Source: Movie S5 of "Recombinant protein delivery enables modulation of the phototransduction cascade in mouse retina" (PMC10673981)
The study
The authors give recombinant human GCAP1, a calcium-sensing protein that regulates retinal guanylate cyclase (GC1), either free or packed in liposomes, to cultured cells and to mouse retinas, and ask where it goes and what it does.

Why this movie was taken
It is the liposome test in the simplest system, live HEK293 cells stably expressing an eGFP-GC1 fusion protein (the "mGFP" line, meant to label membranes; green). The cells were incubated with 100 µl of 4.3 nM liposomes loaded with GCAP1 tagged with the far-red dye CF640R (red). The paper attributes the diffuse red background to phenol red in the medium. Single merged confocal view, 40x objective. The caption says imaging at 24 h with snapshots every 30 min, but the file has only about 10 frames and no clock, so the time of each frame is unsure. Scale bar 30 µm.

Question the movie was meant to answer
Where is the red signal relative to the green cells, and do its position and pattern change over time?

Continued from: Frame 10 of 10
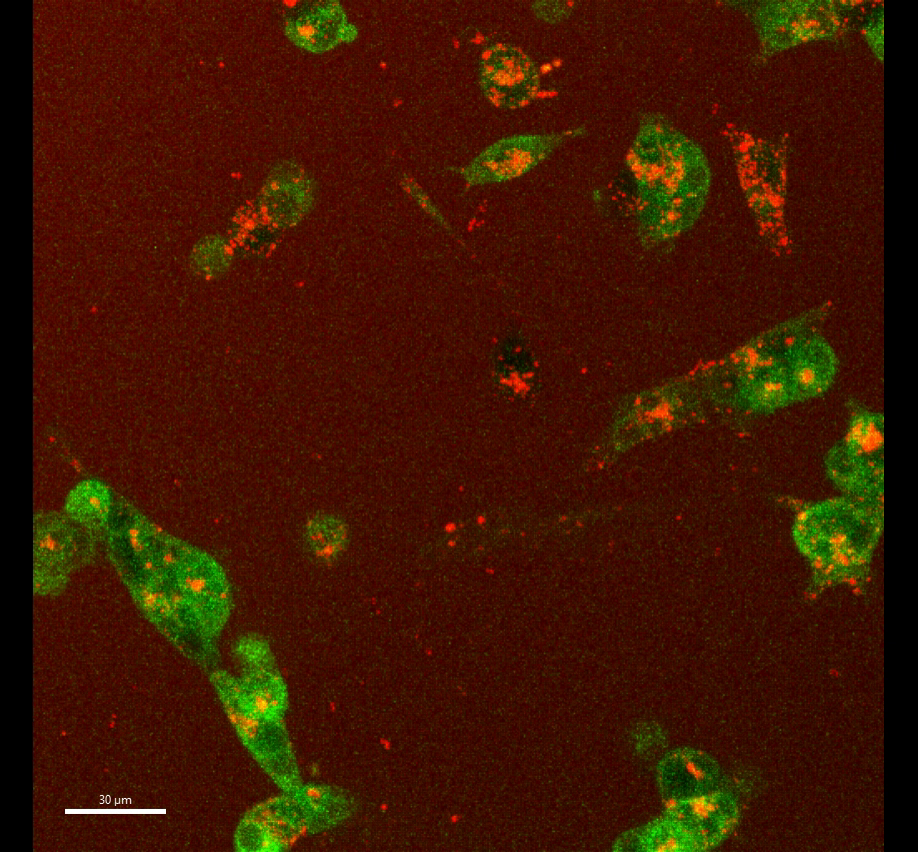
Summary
A soluble protein should cross membranes poorly, so liposomes are meant to carry GCAP1 to HEK293 cells and on into the cytosol, where it could regulate GC1. Times are frame numbers: spacing would be about 30 min by the stated interval, or about 2.5 h if ten frames span 24 h. Cells rearrange far more between frames here than in the companion movie of free GCAP1, captioned at 30 min, which favours the longer spacing, although that movie follows one compact cluster. In frame 1, GCAP1 already sits mainly at the tips of tapered processes, with small puncta over cell bodies. During frames 2–5 the cell cluster loosens and breaks up, and GCAP1 caps, coats or beads many processes. By frames 6–7 puncta are commoner over bodies, including well inside some outlines. In frames 8–10 many cells hold larger interior patches, some beside nuclei, whether rounded or spread, while some tip deposits persist. The likely sequence is surface binding, endocytosis and gathering in endosomes or lysosomes, the usual fate of liposomes elsewhere (PMC11469107). Because most cells cannot be matched, this is a population trend, not a route followed in individual cells.

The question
The movie answers partly. GCAP1 is cell-associated from frame 1, mostly at process tips outside the densest eGFP-GC1 signal. Its pattern does change: the share of deposits lying more than 3 µm inside labelled outlines is 20–30% in frames 1–5, about 40% in frames 6–7 and 50–56% in frames 8–10, and the interior area they cover grows from about 2% to 14%. In the free-GCAP1 movie of the same line, deposits stay mainly at edges and on substrate, with little inside over its shorter span; free dye, imaged in a different line, leaves no comparable deposits on cells. Some patches overlap eGFP-GC1, but this fusion fills internal membranes and nearly unlabelled cells collect GCAP1 too, so overlap does not show binding. Uptake into vesicles is likely, but one plane without an endosome marker cannot prove it. Cytosolic release is not visible: dim cells stay darker than the medium between puncta throughout. In other work, GCAP1 made inside HEK293 cells is diffuse without GC1 and joins it on the ER when both are present (PMC7939455); neither pattern appears here, although a dilute pool could be hidden by the medium's background.

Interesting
First, tapered tips collect GCAP1 even on nearly unlabelled cells (frames 1 and 3). Free GCAP1 also gathers at edges and tips, so a liposome is not needed. Adhesive tails may trap protein or liposomes, or membrane flow may sweep them there. The location is clear; the cause is uncertain. Imaging every minute with a membrane dye, empty labelled liposomes and an actin inhibitor would separate these.

Second, nearly unlabelled cells in a supposedly stable line carry abundant GCAP1 (frames 8 and 10). They may have silenced or lost the transgene, making uptake independent of GC1. I am fairly confident that high GC1 is unnecessary, but not that GC1 is absent. Sorting by eGFP, GC1 immunoblotting and measuring uptake against parental HEK293 cells would test this.

Third, a loose two-lobed clump carries both GCAP1 and eGFP-GC1 and is probably moved about by cells (frames 1–3), a GCAP1 ring without a cell-dark centre appears in frame 7, and a thin process stays anchored in frame 10. Moving cells may shed membrane as retraction fibres or migrasomes, which form on such fibres (PMC11473597), returning cargo to the substrate; settled aggregates could explain some of it. This is tentative; tetraspanin-4 labelling and rapid imaging could test it.

